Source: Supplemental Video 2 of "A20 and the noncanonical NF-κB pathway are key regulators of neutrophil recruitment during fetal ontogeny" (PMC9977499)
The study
The authors compare fetal and adult neutrophils, human and mouse, by gene expression, signalling and functional assays, and ask what regulates neutrophil recruitment before birth. Part of the work is live imaging of yolk sac vessels in mouse fetuses.

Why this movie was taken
It belongs to a pair filmed at two fetal ages, E14.5 (Video 1) and E17.5 (this one). Pregnant Lyz2-GFP mice were anaesthetised and LPS was injected into the uterus between two fetuses; about 2 h later a yolk sac vessel was filmed in vivo by fluorescence microscopy. Neutrophils are identified by their bright GFP signal, shown here in greyscale. Single panel, no clock; each vessel was recorded for about 1 min, frame interval not stated. Scale bar 30 µm. The LPS dose is given as 100 µg in the article but 100 ng in the movie legend. The age is not printed in the frames; it comes from the file's caption number.

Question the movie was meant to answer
How do GFP-positive cells behave in a yolk sac vessel at E17.5 after LPS, and do any interact with the vessel wall?

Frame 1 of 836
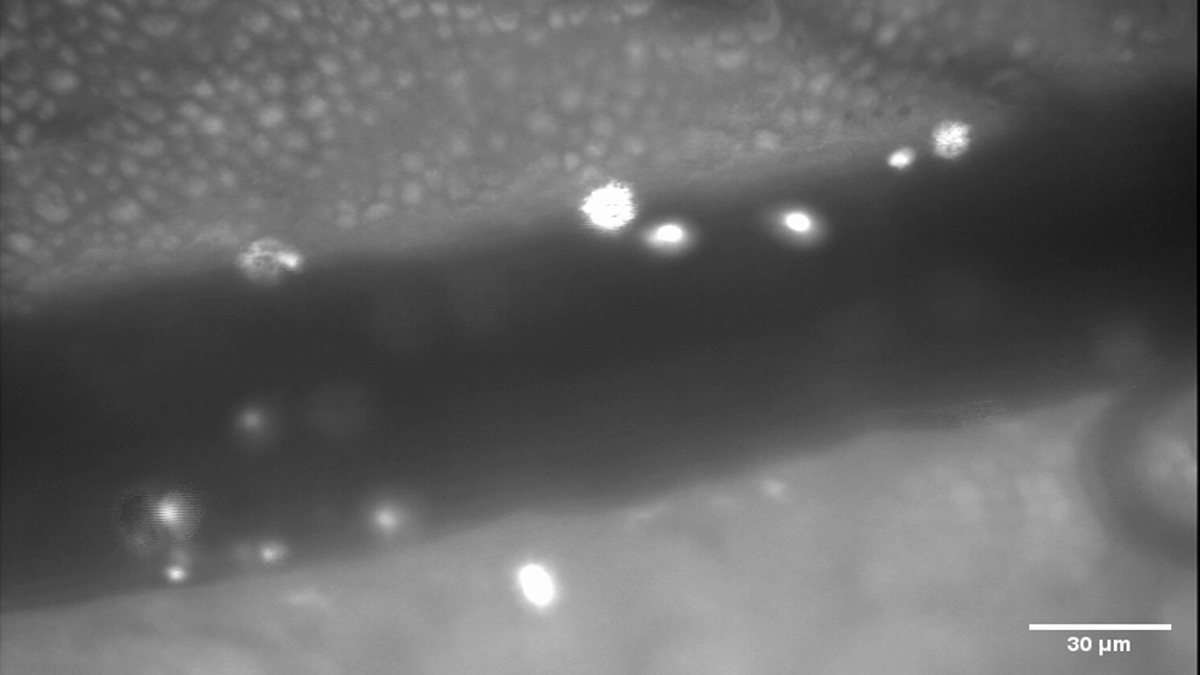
This is a fetal yolk sac vessel about 2 h after LPS was placed in the uterus, and the question is whether late-gestation neutrophils can be captured by its wall. The yolk sac carries fetal blood, whose haemoglobin probably helps make the nearly 60 µm wide lumen dark against the tissue. The cobbled sheet alongside is probably the yolk sac's endodermal epithelium.

In adult venules, inflamed endothelium displays selectins that let neutrophils tether and roll; chemokines then activate their integrins, so they arrest on ICAM-1 and may crawl out. Recruitment through this cascade is known to be weak early in fetal life and to mature with gestation, hence the comparison with E14.5.

About ten Lyz2-GFP-positive cells or bright spots are already present, most lying along the two vessel margins, as expected if the wall is holding or slowing them. Fainter, blurred cells in the lumen probably lie at other depths. One cell near the lower margin shows line-combing, which suggests it is moving. A bright cell beyond that margin could be tissue-resident or emigrated. Lyz2 also marks monocytes and macrophages, so the larger, granular cells may not be neutrophils. One frame cannot separate rolling, adhesion and passing flow.

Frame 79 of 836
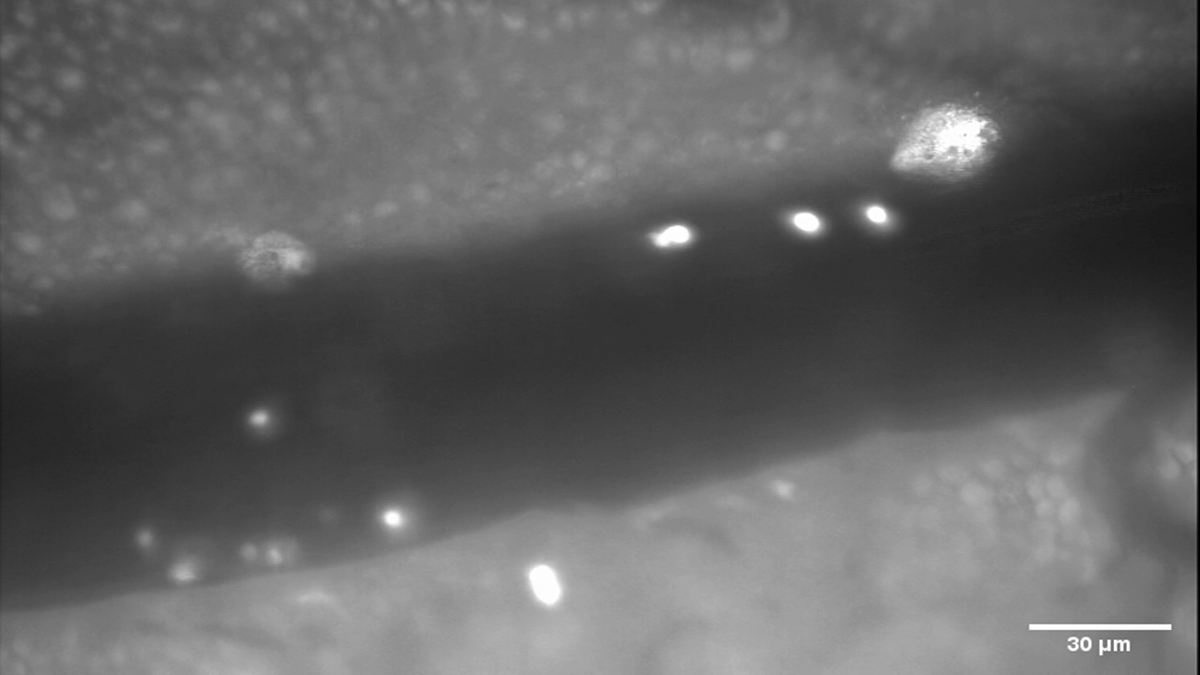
The vessel wall is now handling leukocytes in several ways at once: some stay put, some creep or roll, and others pass in the blood as streaks. Two compact GFP-bright cells near the upper margin hold their place. A third, probably one just seen sweeping along this margin at about 250 µm/s, stops beside them and stays, consistent with capture from flow followed by arrest, probably through integrins.

On the same margin, the large granular cell creeps 4-5 µm in nearly 5 s, then lets go and covers about 65 µm in under a second to overlap two cells farther along, so the enlarged bright patch there is its arrival. On the lower margin, another cell slows to about 3 µm/s for roughly a second, then breaks away and travels about 100 µm in the next second. Slow, margin-hugging travel that ends abruptly fits selectin-dependent rolling whose bonds fail under shear. Both cells leave in the direction of the streaks, which is therefore downstream. Speeds assume the recording spans a minute.

Focus shifted near the end and enlarged a stationary granular cell, so size and texture are weaker clues to cell type than I suggested.

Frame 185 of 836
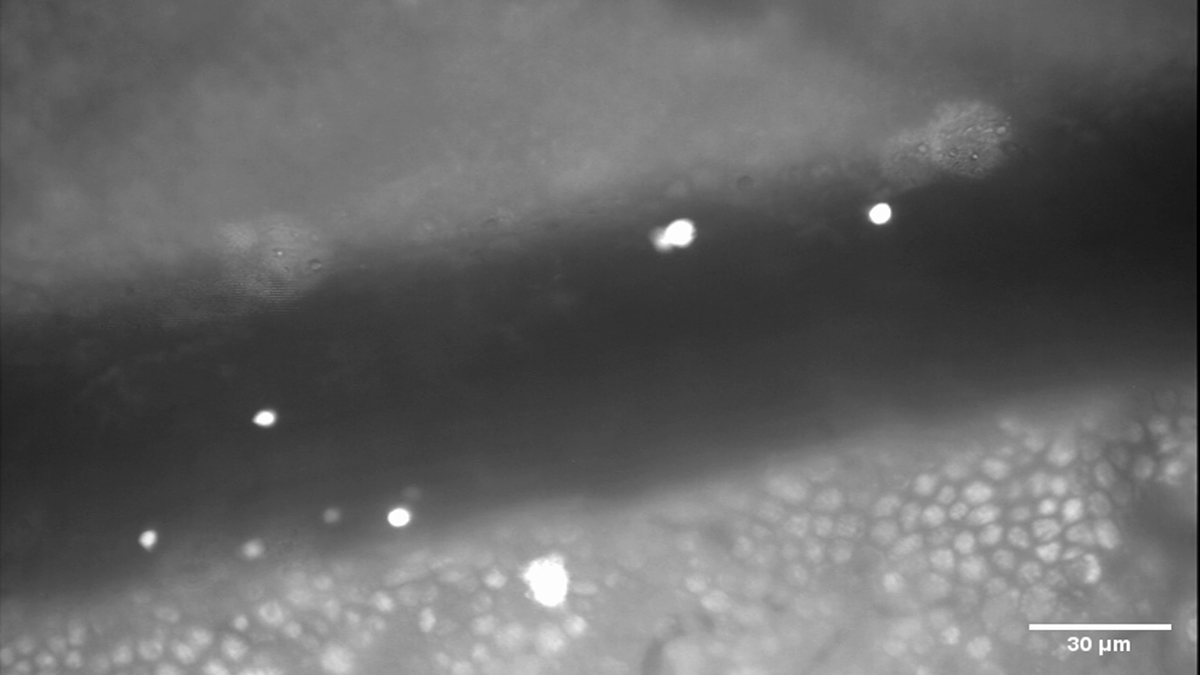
The wall's hold on these cells is proving reversible. One of the compact GFP-bright cells on the upper margin, stationary earlier, starts to creep, rolls about 12 µm to its neighbour, passes it and leaves downstream along the same margin at roughly 60 µm/s, while the neighbour stays. Its bonds, selectin or integrin, probably yielded to shear, so I was too quick to suggest arrest for it.

On the lower margin one bright cell travels the whole visible wall in fast and slow steps. A second rolls about 65 µm in 1.6 s, near 40 µm/s if 836 frames span a minute, and lodges against an attached cell for about half a second before sweeping away at nearly 250 µm/s. The attached cell keeps its place, so brief contact neither traps the roller nor dislodges the holder. Streaks in mid-lumen show other cells passing faster still.

A blurred cell within the lumen sharpens with refocusing but stays put despite the flow, so it is probably attached to the near or far wall. The granular cell that had overlapped the pair farther along the upper margin moves on within about half a second, so that bright patch was a passing cell, not an aggregate.

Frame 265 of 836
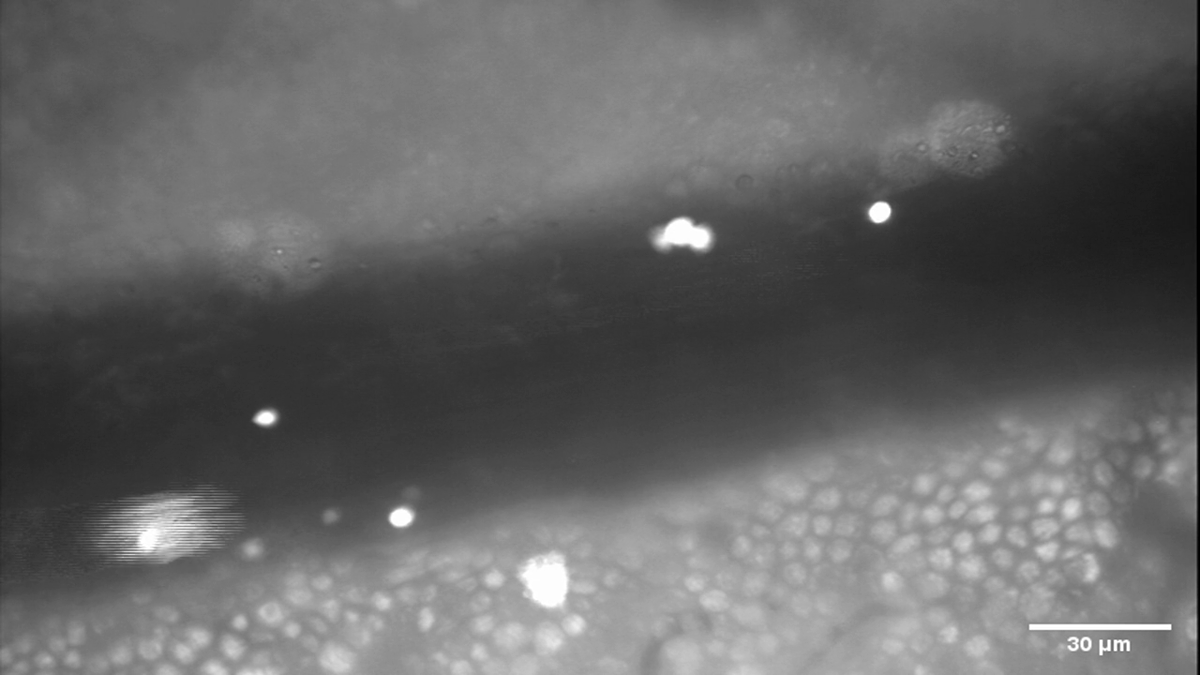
The wall catches another cell from the flow, at a place where it already holds some. A GFP-bright cell sweeps along near the upper margin at about 240 µm/s if the recording spans a minute, runs into the adherent group, stops there at once, then slides round to its downstream side within about half a second and settles as a new rounded lobe. The lobe stays to the end of the interval. The sudden stop against attached cells suggests that an adherent leukocyte helped tether the newcomer, which in adult vessels works through L-selectin and PSGL-1. Activated endothelium at the same spot, or slower flow around the group, could also explain it.

Capture remains selective: streaks pass through the lumen, and a large blurred signal sweeps over an attached cell on the lower margin, probably one or more out-of-focus cells in flow. The attached cells beneath and around it stay put, which supports firm adhesion, although roughly 6 s is short of the 30 s often used to define arrest.

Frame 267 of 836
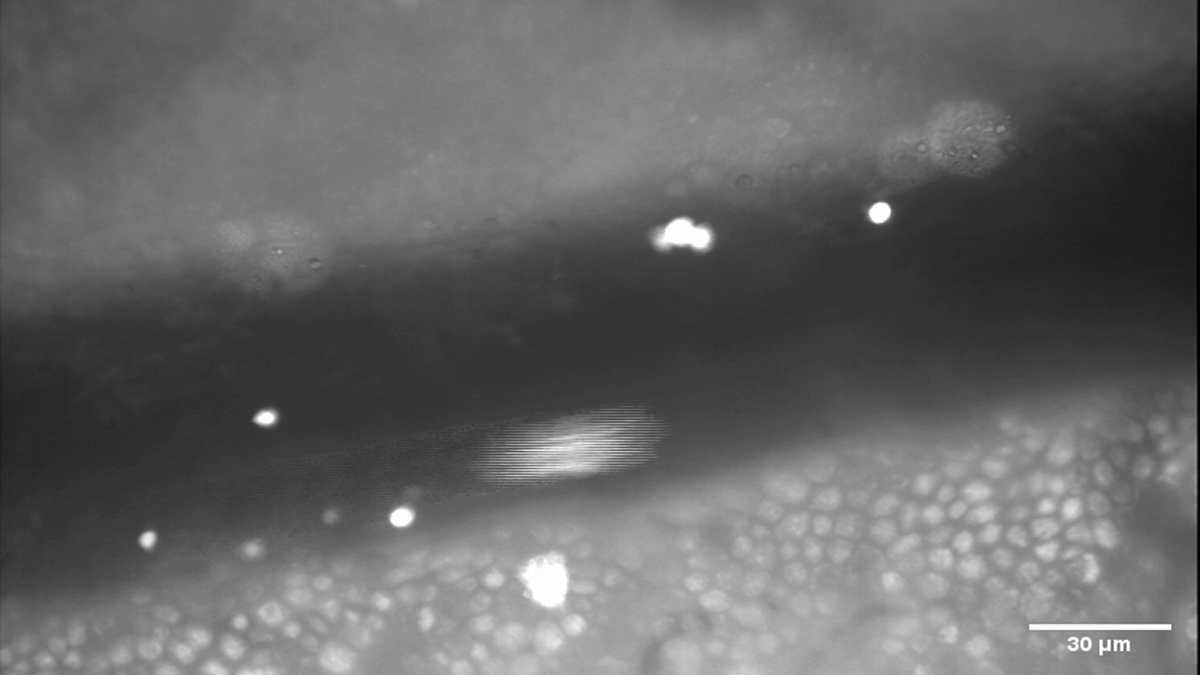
The flow is carrying a GFP-positive cell, or a small clump, past the wall without visible capture. The blurred signal that overlay the attached cell on the lower margin is gone from there, and one of similar size and brightness now lies about 90 µm along the vessel. If it is the same object and the recording spans a minute, it travels roughly 600 µm/s, some thirty times the rolling estimate. That is fast enough for free flow and supports the earlier reading of passing cells. Its breadth probably combines defocus with motion smear, so a clump is not established.

The cell it swept over stays in place and compact, and the other attached cells also hold, so their bonds withstand the passing flow. The attached cell within the lumen tapers toward the side the passing signal came from, probably upstream. A membrane tether or trailing uropod under shear could produce this, but neither is resolved.

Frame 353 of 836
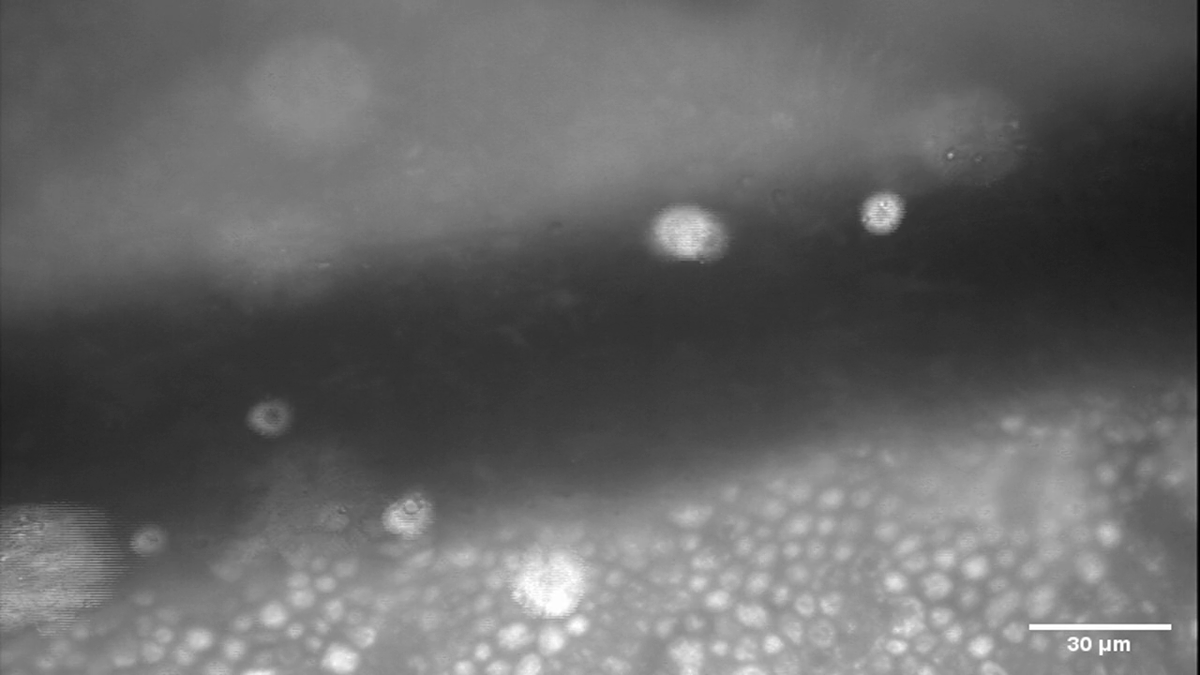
The wall brakes a cell almost to a stop and then loses it. A GFP-positive cell rolls along the lower margin past the attached cell, covering nearly 60 µm in a second. It then slows to about 12 µm/s and next to about 4 µm/s, if the recording spans a minute, and its combed outline becomes compact. After nearly 2 s of this it breaks away, reaching more than 140 µm/s, checks once more and leaves the field. Slowing fits growing numbers of selectin bonds, perhaps with early integrin engagement; the escape suggests that these bonds failed under shear before arrest. Rolling speed along one wall therefore varies more than tenfold in a single cell.

The upper-margin group, its neighbour and the attached cell on the lower margin keep their places; their final broadening is defocus, not spreading. A blurred signal drifts beyond the upper margin along a curved path at about 15-20 µm/s, too fast for tissue crawling, so it is probably a cell in another, out-of-focus vessel. Near the end a very faint, defocused object creeps along the lower margin, probably a cell rolling at another depth.

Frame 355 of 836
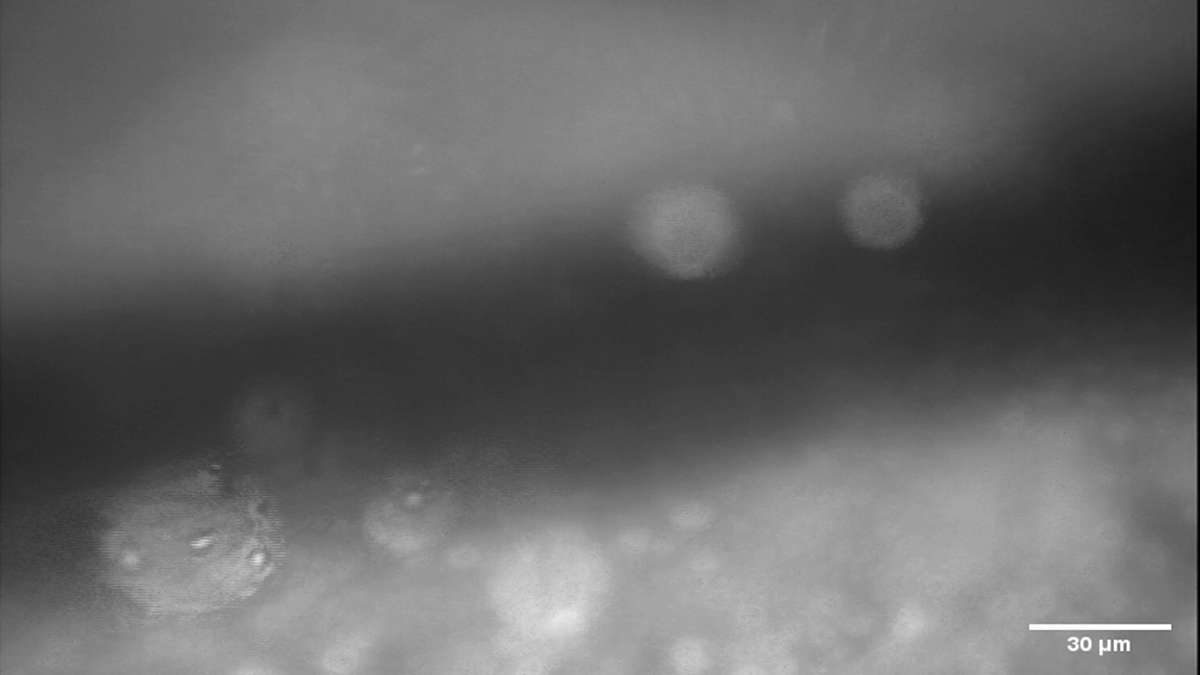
The blood is carrying another GFP-positive cell or clump past the wall's captured cells. Its broad, blurred signal, which was only partly in view before, advances roughly 30 µm in two frames, about 200 µm/s if the recording spans a minute, and its combed edges confirm motion. That is well above the rolling speeds seen here, yet slower than the earlier passing signal. Slower flow near a wall, or fetal heartbeat pulsation, could explain the difference, as could brief wall contact, although no braking is seen.

The signal is nearly 40 µm wide, several times a neutrophil's diameter, but defocus inflates it, so an aggregate remains possible but unproven. Bright specks inside it are probably refractile material in the light path, not granules or separate leukocytes.

The two upper-margin sites, the lower-margin cell and the dim lumen cell stay put; they enlarge and fade because focus moved, not because they spread. The passing signal covers a smaller cell near the lower margin, so whether that one still holds is unclear.

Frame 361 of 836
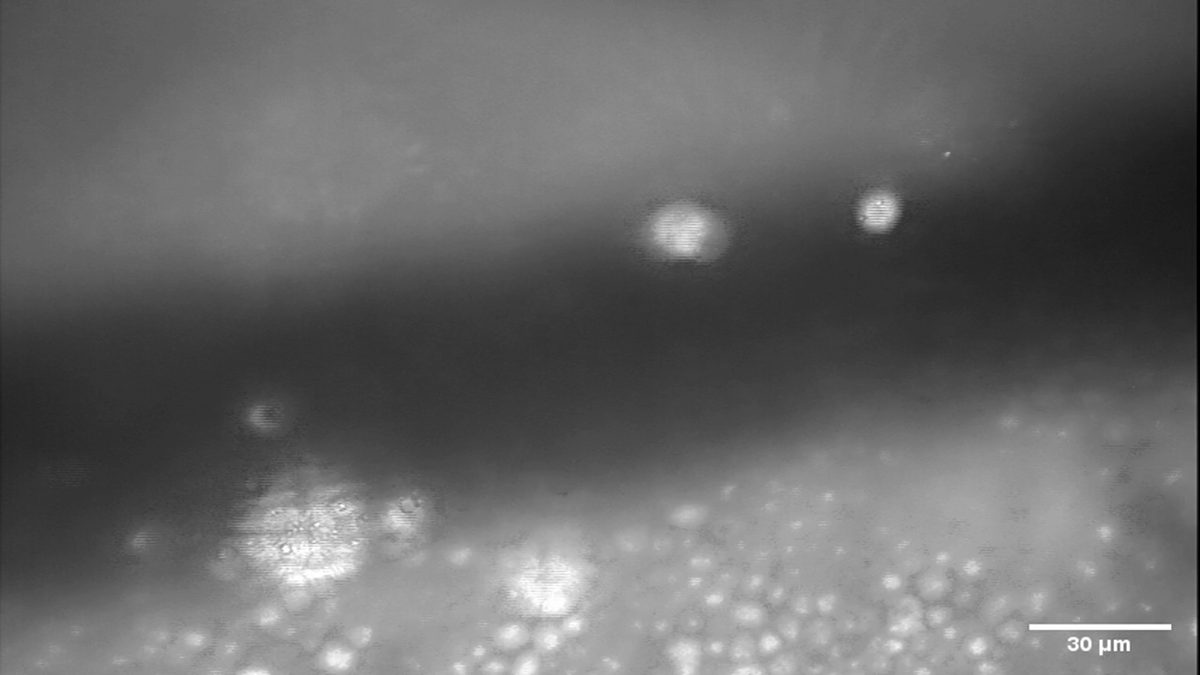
The wall, or another force near it, now appears to slow the large GFP-positive object. It advances only about 5 µm, then 3, then jumps 16 along the lower margin, averaging roughly 60 µm/s if the recording spans a minute. Brief selectin bonds forming and breaking could produce this stop-and-go, but pulsatile flow could too, and refocusing coincides with the jump. The last two frames look nearly identical, so no arrest is shown.

Refocusing leaves the object bright, textured and about 25 µm wide, too large for one neutrophil. That strengthens the case for a leukocyte cluster, though no cell borders are resolved. Specks within it change between frames, perhaps because red cells cross the light path.

A small cell uncovered behind it is probably the one hidden earlier, still holding. The other attached cells keep their places and regain their compact outlines, confirming that they had not spread. Combing now marks these stationary cells as well, so I was wrong to treat it as proof of cell movement.

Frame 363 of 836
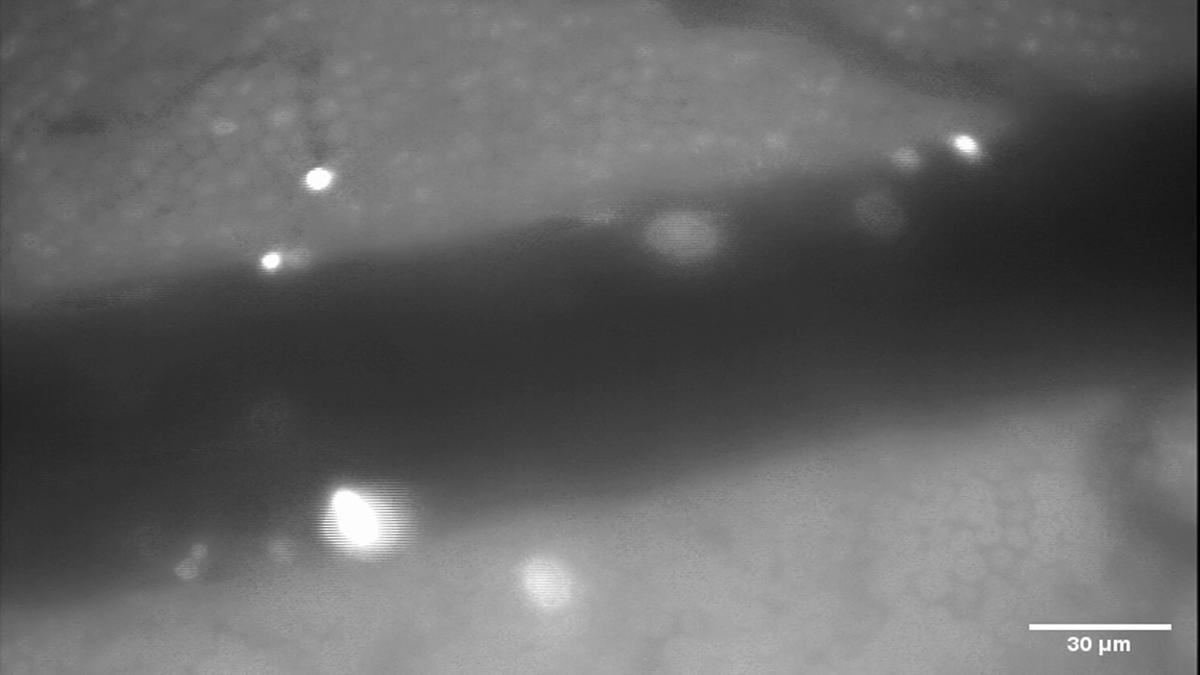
The large GFP-positive object continues along the lower margin, about 11 µm in two frames, or roughly 80 µm/s if the recording spans a minute. That is well below the fastest passing signal, so transient wall contact remains possible, but slow near-wall plasma would do the same and no arrest is seen. In sharper focus its combed halo surrounds a tilted, saturated core about 10 by 12 µm. The core could be one cell or two overlapping cells, so it does not yet tell whether the object is a cluster.

The new focal plane probably uncovers GFP-bright cells along the upper margin, rather than showing arrivals. One lies just beyond that margin at the end of a thin dark channel, probably a side vessel, and close to the path of the blurred signal seen drifting there earlier. It is probably that same cell, carried in a tributary, although a resident or emigrated cell is not excluded. The two previously followed upper-margin sites dim but hold position.

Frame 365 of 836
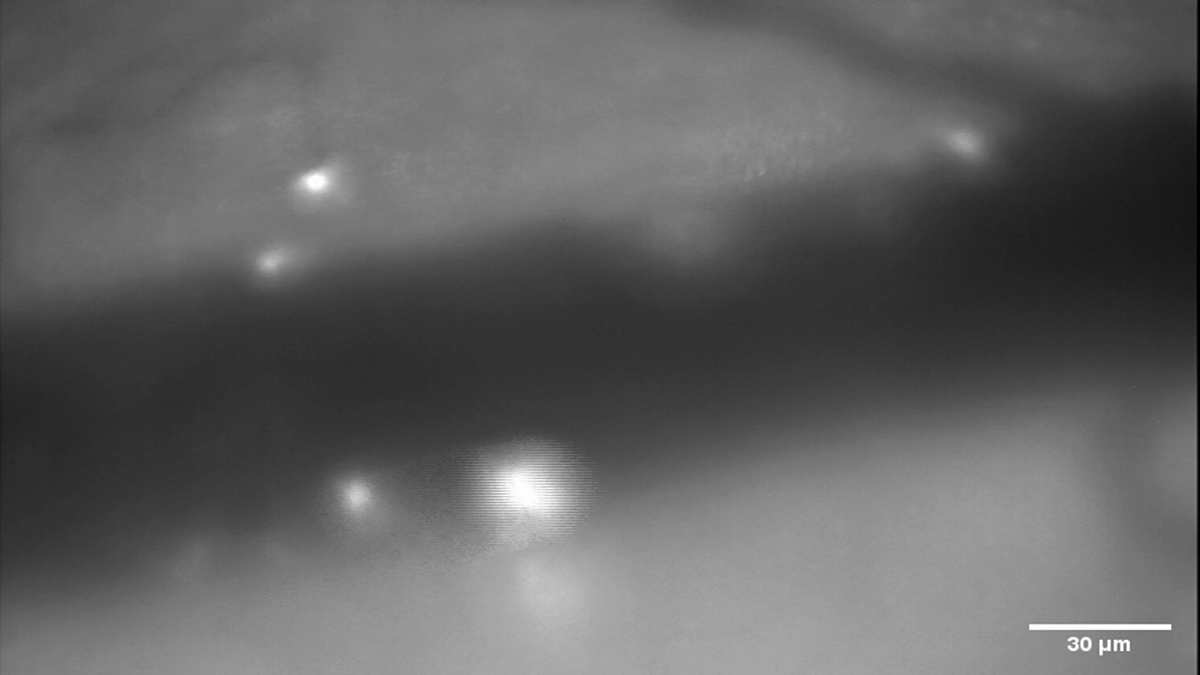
The flow carries the large GFP-positive object on, while a compact cell remains at the lower wall where the two had overlapped. The object moves about 36 µm in two frames, or roughly 250 µm/s if the recording spans a minute, similar to its speed before it seemed to slow. This is no arrest: any brief selectin bonds have failed, or there was never a firm hold.

The compact cell coincides with one end of the earlier saturated core, so that core was probably the passing object overlapping a slower cell, and the apparent slowing may partly reflect this. The compact cell is probably the faint, defocused one that had been creeping along this margin ahead of the object and has now been overtaken, though its release from the passing object cannot be excluded.

The bright cells on and beyond the upper margin keep their places; they blur and fainter ones fade because focus shifted, not because they spread or detached.

